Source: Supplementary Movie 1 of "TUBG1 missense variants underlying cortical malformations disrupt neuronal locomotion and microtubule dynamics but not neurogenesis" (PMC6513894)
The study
The authors take missense variants of TUBG1 found in people with cortical malformations, express them in embryonic mouse cortex by in utero electroporation, and test what they do to new-born neurons, microtubules and the centrosome.

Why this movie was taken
It is the control for the live imaging of neurons in slices. Mouse embryos were electroporated at E14.5 with an empty vector carrying the neuron-specific DCX promoter (no TUBG1), plus a GFP reporter under the neuronal NeuroD promoter. Green therefore marks electroporated neurons; other cells are unlabelled. At E16.5 the brains were cut into 300 µm slices, cultured for about a day, and imaged by confocal microscopy (25x objective; 40-50 optical planes 0.5 µm apart) every 30 min for 10 h. The file has 20 frames, one panel, no printed clock, scale bar or region labels; how the planes were combined is not stated.

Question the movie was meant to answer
How do the shape and position of control neurons change over the recording, and which cells, if any, move, pause or stay in place?

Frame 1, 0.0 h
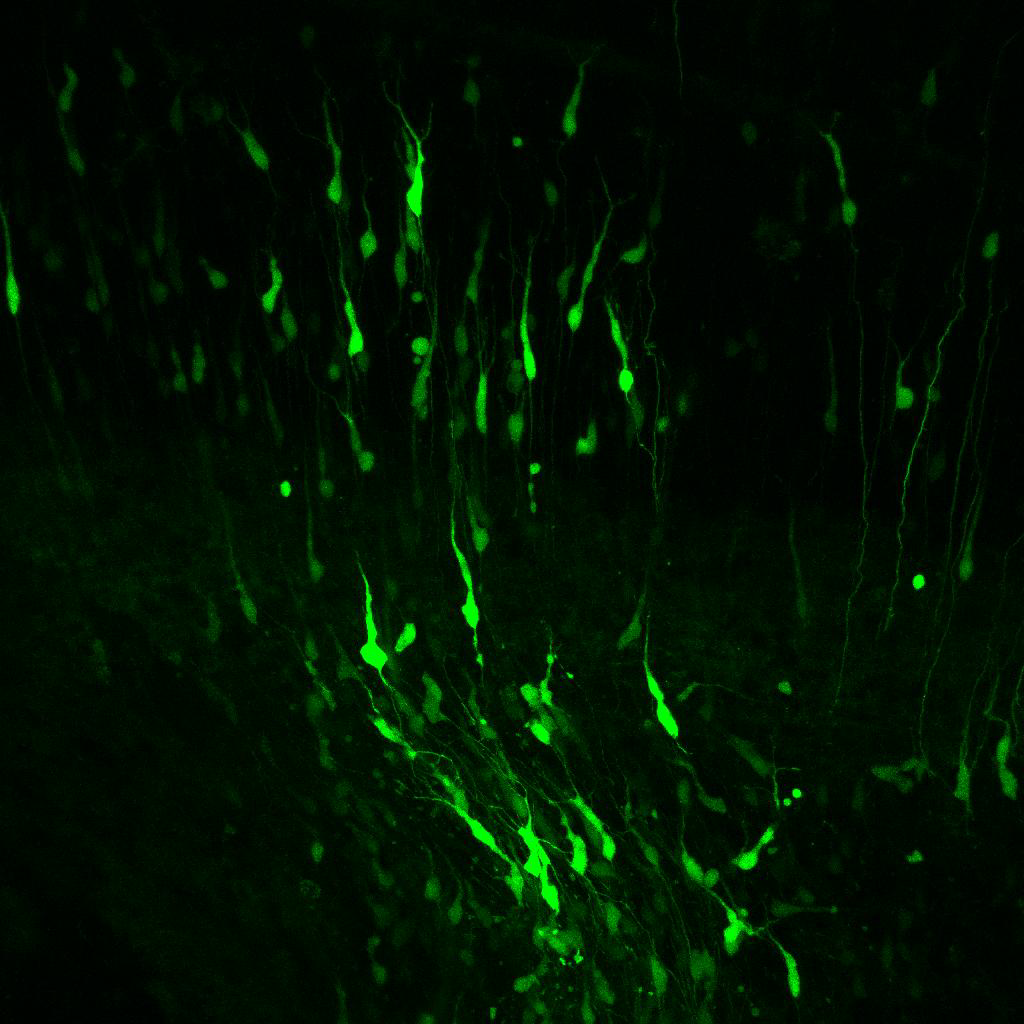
These are new-born projection neurons of the embryonic mouse cortex, about three days after electroporation, spread along their route from the germinal zone to the cortical plate. From other work, such neurons pass through a multipolar stage in the subventricular and intermediate zones, become bipolar, and climb radial glial fibres. The leading process extends, the centrosome advances into a swelling ahead of the nucleus, and microtubules, dynein and actomyosin then bring the nucleus forward, so the soma moves in jumps separated by pauses. γ-Tubulin nucleates microtubules, notably at the centrosome, which is why TUBG1 variants might disturb this cycle; these empty-vector neurons set the baseline. The NeuroD-GFP reporter fills the cytoplasm but shows neither centrosomes nor the unlabelled glia.

Many neurons are already bipolar. In the upper tissue, probably the cortical plate, spindle-shaped somata carry a thick leading process pointing the same way, presumably toward the pia, some with branched tips, and several trail a thin process. Deeper, probably in the intermediate zone, neurons are crowded and tilted, and some have several processes, as expected around the multipolar-to-bipolar transition. A few rounded, process-free bodies may be dying cells or fragments. One frame gives polarity, not motion, so which neurons are travelling remains open.

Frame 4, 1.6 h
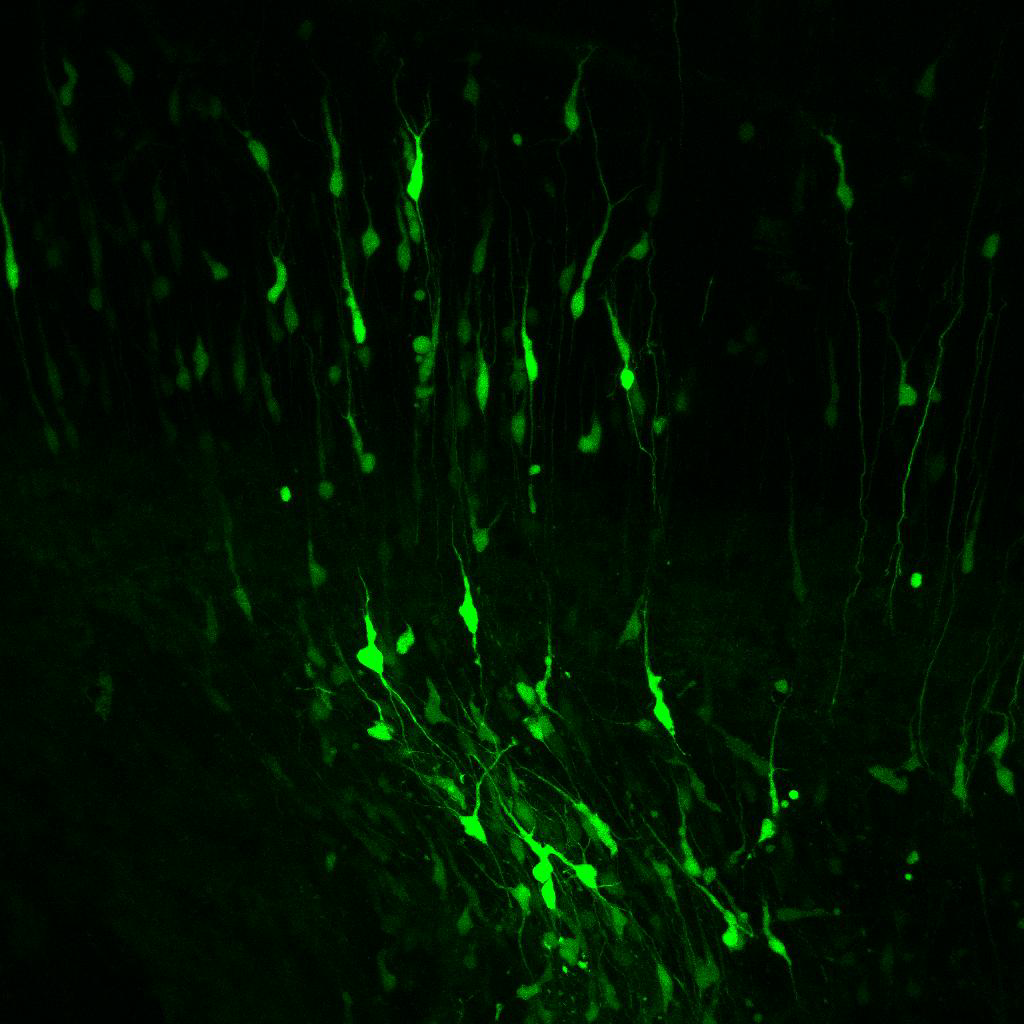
The neurons divide their effort by depth: most deeper cells are reshaping processes, while some upper ones creep forward. In the probable intermediate zone, one bright neuron loses the branched process it had pointed obliquely and builds a thick, forked one at a new angle, with little net movement of its soma. Such swapping probably tests directions, with actin and microtubules dismantled on one side and assembled on another. An overlapping group of bright neurons pushes out a sideways process that thickens until it meets a neighbour that has rounded up. Higher, a bipolar neuron withdraws the tip of its leading process by more than a soma length, and another develops a distinct swelling in its proximal leading process before its soma advances much, consistent with the dilation stage, though the centrosome is unseen.

One deep neuron does travel: by 1.1 h its cell body has moved about a soma length toward a pair of round bodies, and by 1.6 h nearly half of its cytoplasm appears to have passed into the process beyond.

In the upper tissue, several bipolar somata advance toward the presumed pia by less than a soma length, while others with equally good leading processes hold still. The rounded bodies scarcely shift, so this is not slice drift. Polarity alone therefore does not predict movement; the stationary cells may be pausing or already settled.

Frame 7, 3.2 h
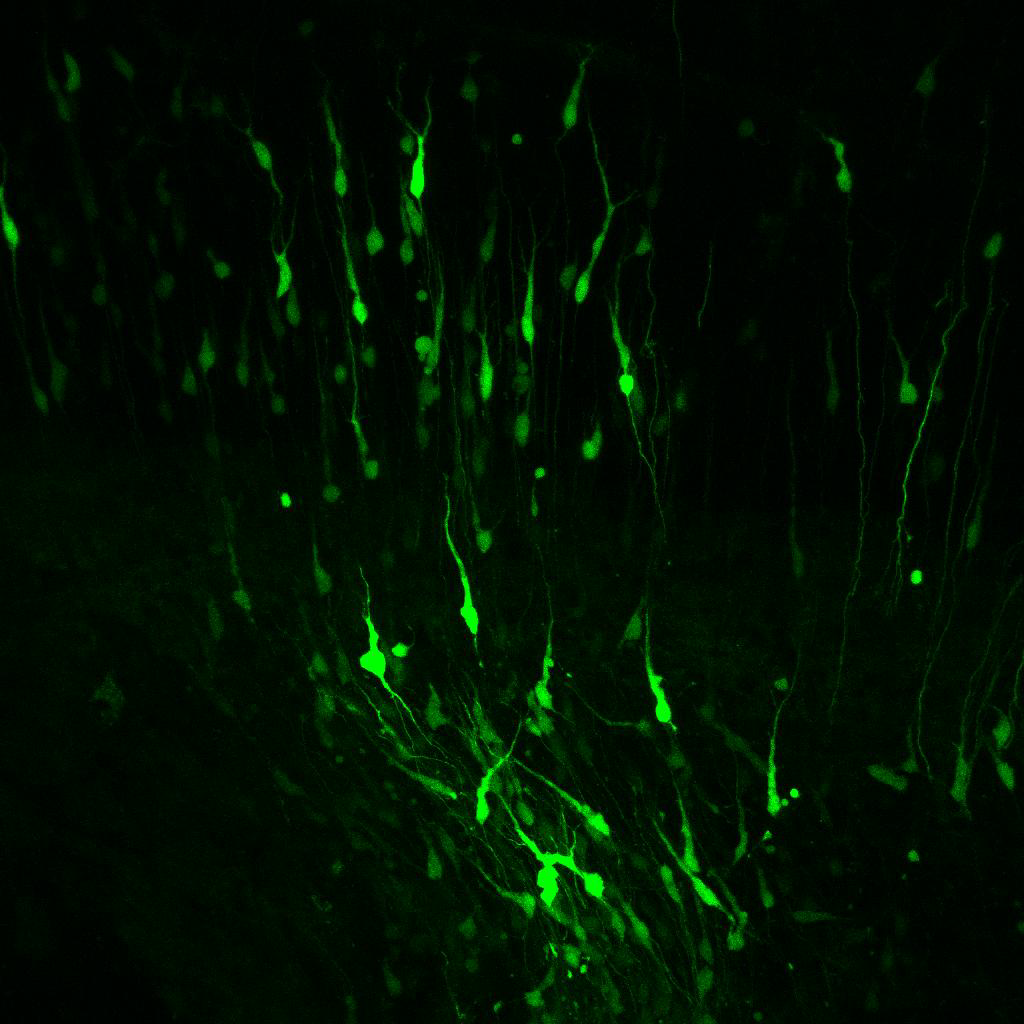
The neurons are separating process growth from soma movement, as the two-stroke migration model predicts. Near the top of the probable intermediate zone, the bipolar neuron that had withdrawn its tip regrows its leading process steadily by roughly two soma lengths while its soma stays put and its trailing process fades. Another keeps a swelling ahead of its soma without much net advance, so a dilation does not lead promptly to nuclear movement.

Deeper, one neuron shows a swelling in its proximal process at 2.6 h, then its soma jumps more than a soma length within half an hour and narrows into a spindle. That abruptness suggests dynein-microtubule pulling and actomyosin pushing, though neither is visible. Beside the round bodies, the travelling neuron finishes passing its bulk into its upper process, leaving a shrinking remnant behind. The neuron with the new forked process slims and creeps into it, so that direction is holding. A multipolar neighbour extends a thin side process, withdraws it, and thickens an ascending branch.

In the probable cortical plate, one bipolar neuron that had held still since the start likewise moves its soma about a soma length in the last half hour. A few others advance by up to that much, and some barely shift.

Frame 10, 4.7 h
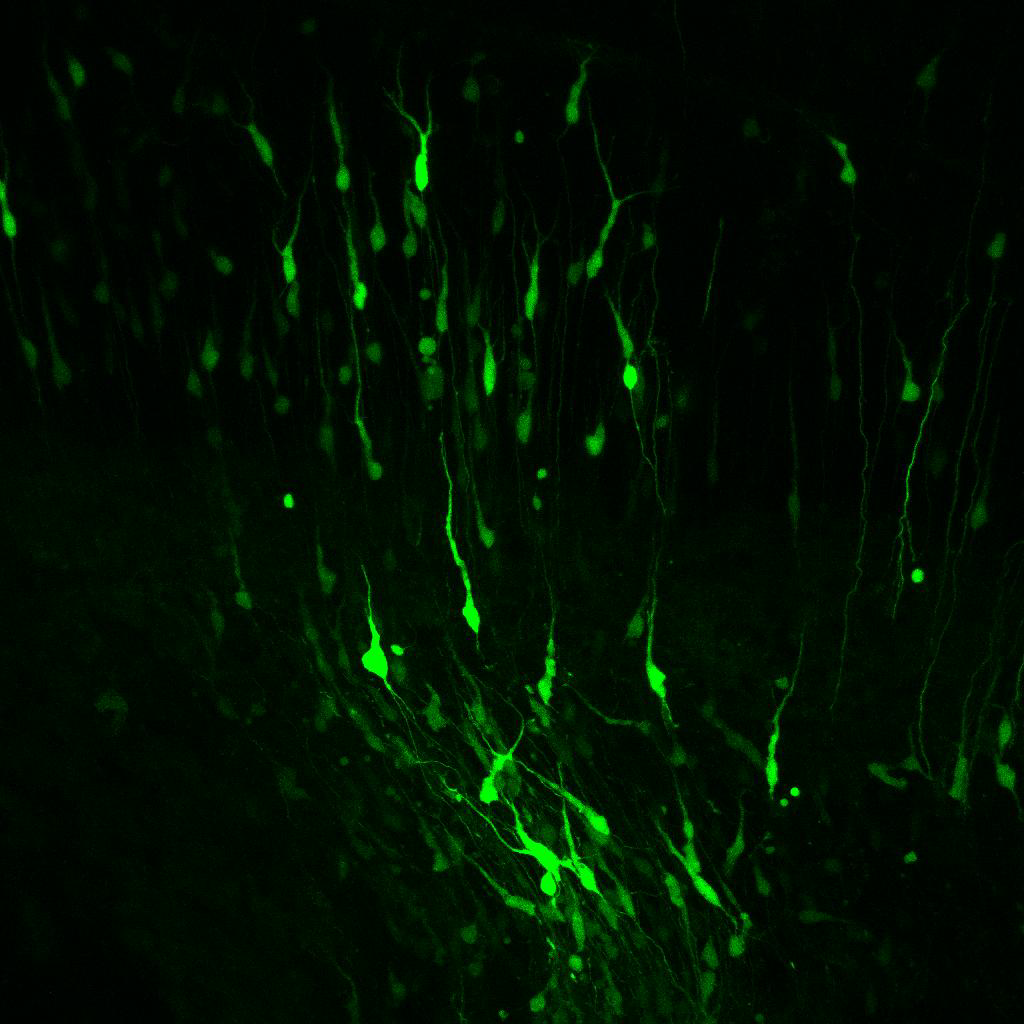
The stalled migration cycle now completes in one deeper neuron: near the top of the probable intermediate zone, the cell that had held a swelling ahead of its soma moves its cell body into it, mostly in the last half hour, and its rear tapers. Dilation therefore can precede translocation by hours, probably while pulling and rear contraction build up. The neuron beside the stationary round bodies likewise shifts its bulk about a soma length forward and becomes spindle-shaped. The long-process neuron still only extends, its soma fixed.

In the crowded zone, the brightest overlapping neurons shift their bulk into a thick oblique branch while a rounded body stays behind, and a second, thinner oblique process grows out beside it. The thick sideways process draws back toward this group, leaving the neighbour it had reached with one thin ascending process, which suggests progress toward bipolarity in that neighbour. The cells overlap too closely to assign every process.

One dimmer neuron lower in the probable cortical plate climbs more than a soma length past stationary round bodies. Higher up, a forked neuron climbs about a soma length as its side branch lengthens, while others barely move, so branching does not itself mean arrest.

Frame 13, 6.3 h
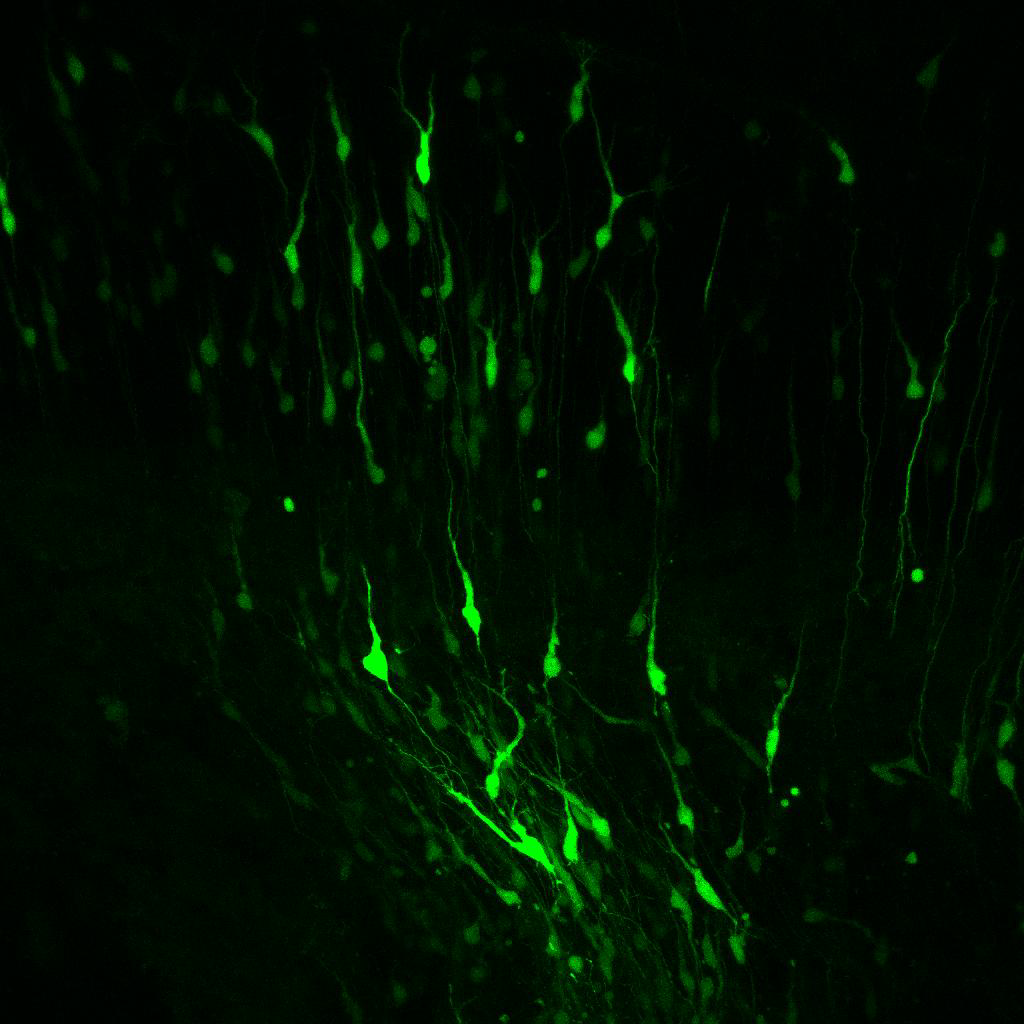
The crowded multipolar neurons are now committing to an axis. In the brightest overlapping group, a formerly thin oblique process thickens over the first hour and gains a ruffled, growth-cone-like tip, while the other thick branch shrinks to a stub and the rounded rear body closes up against the spindle-shaped front by 6.3 h. Because the cells overlap, the growing process and the shrinking branch may belong to different neurons. A neighbour holds its soma until about 5.3 h, thickens its ascending process, then moves about a soma length into it. Another consolidates its thin processes into one curved, branched leading process, its soma nearly fixed. Microtubules probably become favoured in one process as rivals collapse.

The long-process neuron stops extending; its distal process thins while the part next to the soma thickens, perhaps a dilation forming.

In the probable cortical plate, several somata advance, including a forked neuron whose cell body nears its branch point and one that had barely moved before 4.7 h. Others, like the round bodies, barely move. Near the top of the probable intermediate zone, an oval, process-free body has shrunk almost to nothing since the start; it may have died or moved out of the imaged planes.

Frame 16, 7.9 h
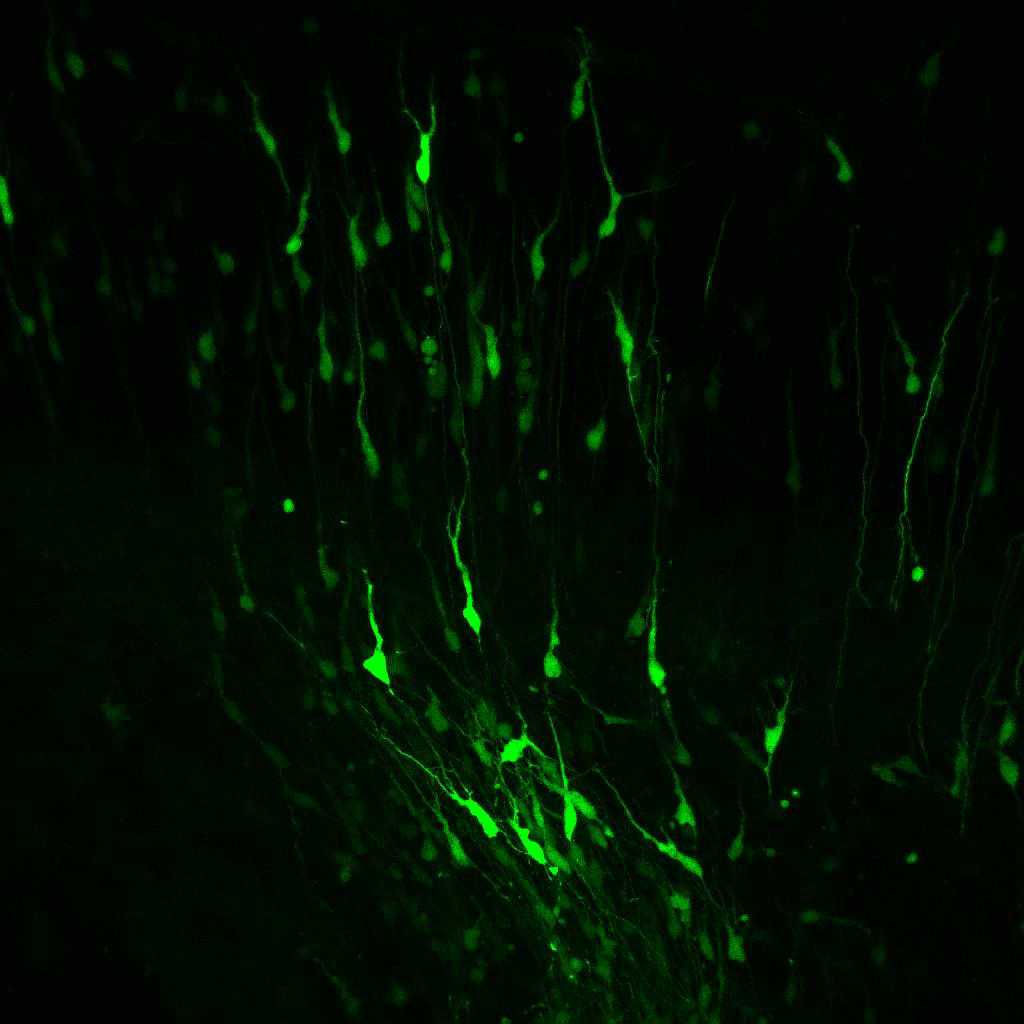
Several neurons convert polarity into soma movement, but that polarity can be undone. The front neuron of the brightest crowded group slides more than a soma length into its oblique leading process, mostly by 7.4 h, uncovering a second body that stays behind with the stubby branch. A neuron deeper on that side holds still until 7.4 h, then appears to jump more than a soma length, while another advances about a soma length, mostly after 6.8 h, and loses its trailing process.

The neuron with the curved leading process first moves its soma into it, then dismantles that process and sprouts others by 7.4 h. Translocation thus need not end multipolar behaviour; microtubule support probably shifts between processes. Beside the round bodies, another neuron shortens and branches its leading process with little net advance.

Near the top of the probable intermediate zone, a bipolar neuron forks its leading process while its soma pauses. In the probable cortical plate, a neuron that had held a rounded soma behind a swollen leading process moves its cell body forward into it by 6.8 h, leaving a branched trailing process, so the dilation-then-translocation sequence runs here too. A few other somata advance by less than a soma length; the rest stay put.

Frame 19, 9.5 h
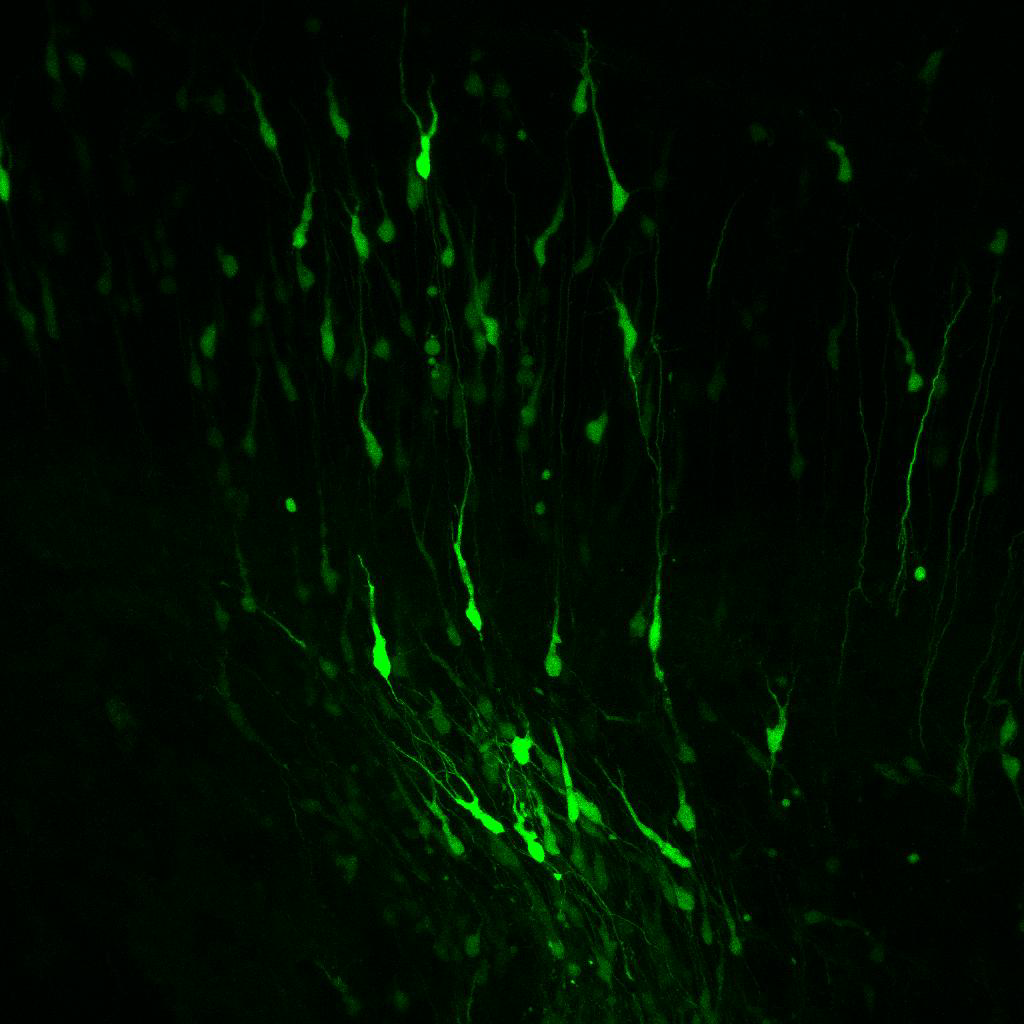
The neurons alternate soma advance with renewed branching. In the probable cortical plate, the forked neuron that was nearing its branch point moves its soma into it by about 8.9 h. Its ascending branch thickens while the side branch stays thin and dim but does not disappear, so one branch is favoured without the other having been removed; microtubule support probably differs between them. A nearby fork-tipped neuron lengthens one branch while its soma stays nearly still, and another upper soma climbs nearly a soma length.

Near the top of the probable intermediate zone, a bipolar neuron pauses until about 8.4 h, then moves its cell body about a soma length into its thickened leading process. It becomes spindle-shaped, as expected when nuclear pulling and rear contraction act together. A triangular neighbour streamlines, with little net advance.

The brightest crowded neuron, which slid forward earlier, now pauses and opens a wide fork ahead of its soma, so translocation gives way to renewed exploration. The once curved-process neuron stays multi-branched without travelling, and the round bodies stay put.

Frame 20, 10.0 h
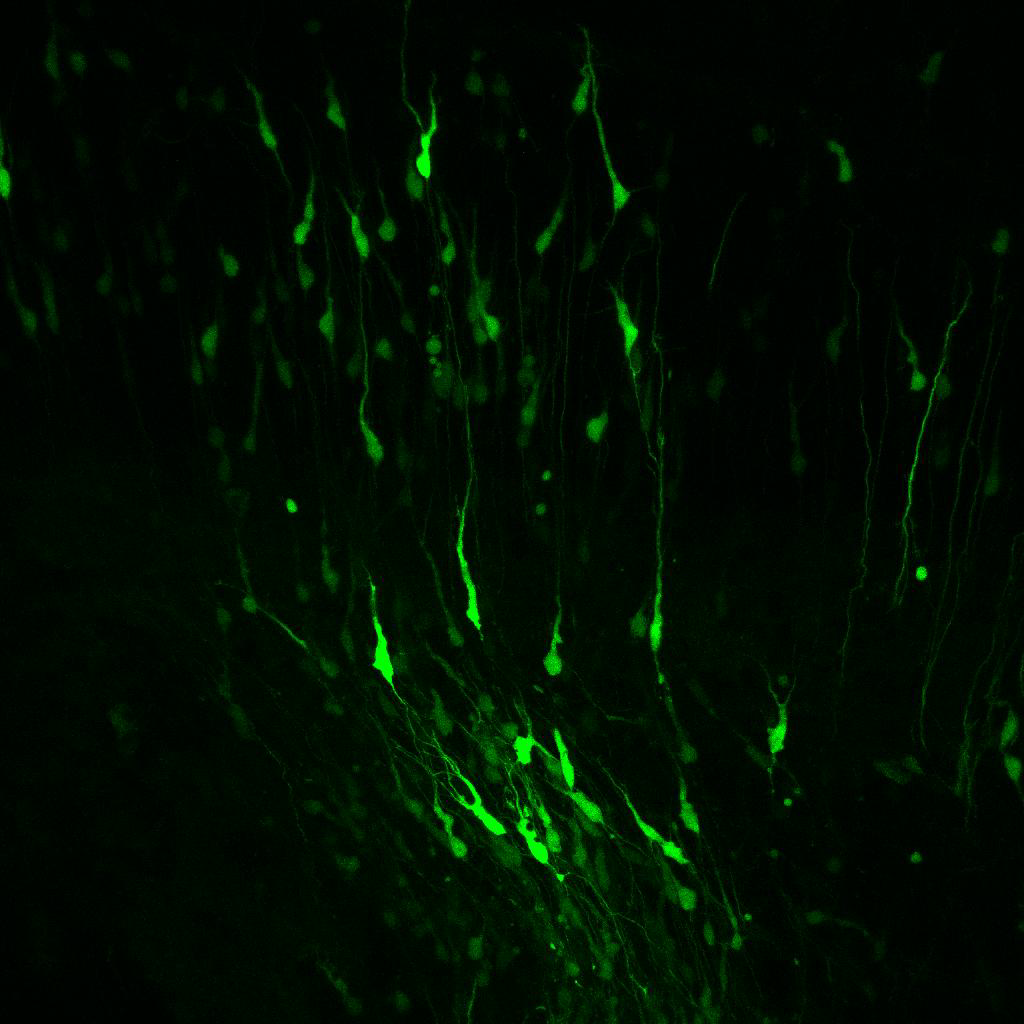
In the last half hour, one crowded neuron completes a soma jump while its neighbours mostly prepare or explore. Its cell body advances about a soma length into its leading process, shortening into a compact spindle and exposing the neuron behind it. The rear clears as the front fills, as expected if nuclear pulling and rear contraction act together.

A deeper neuron keeps its rear in place but gains a swelling in its proximal leading process, separated from the soma by a narrowing, probably a dilation awaiting the nucleus. The brightest neuron remains paused with its fork and branched tips. Near the top of the probable intermediate zone, one bipolar neuron shortens its leading tip without travelling, while another evens out its soma bulge into its thick process.

Most neurons in the probable cortical plate creep by less than a soma length or hold position, like the round bodies. Over 10 h, control neurons thus move asynchronously: many make brief jumps between long pauses, while some upper ones gained a little ground in nearly every interval. A pause alone does not mean arrest.

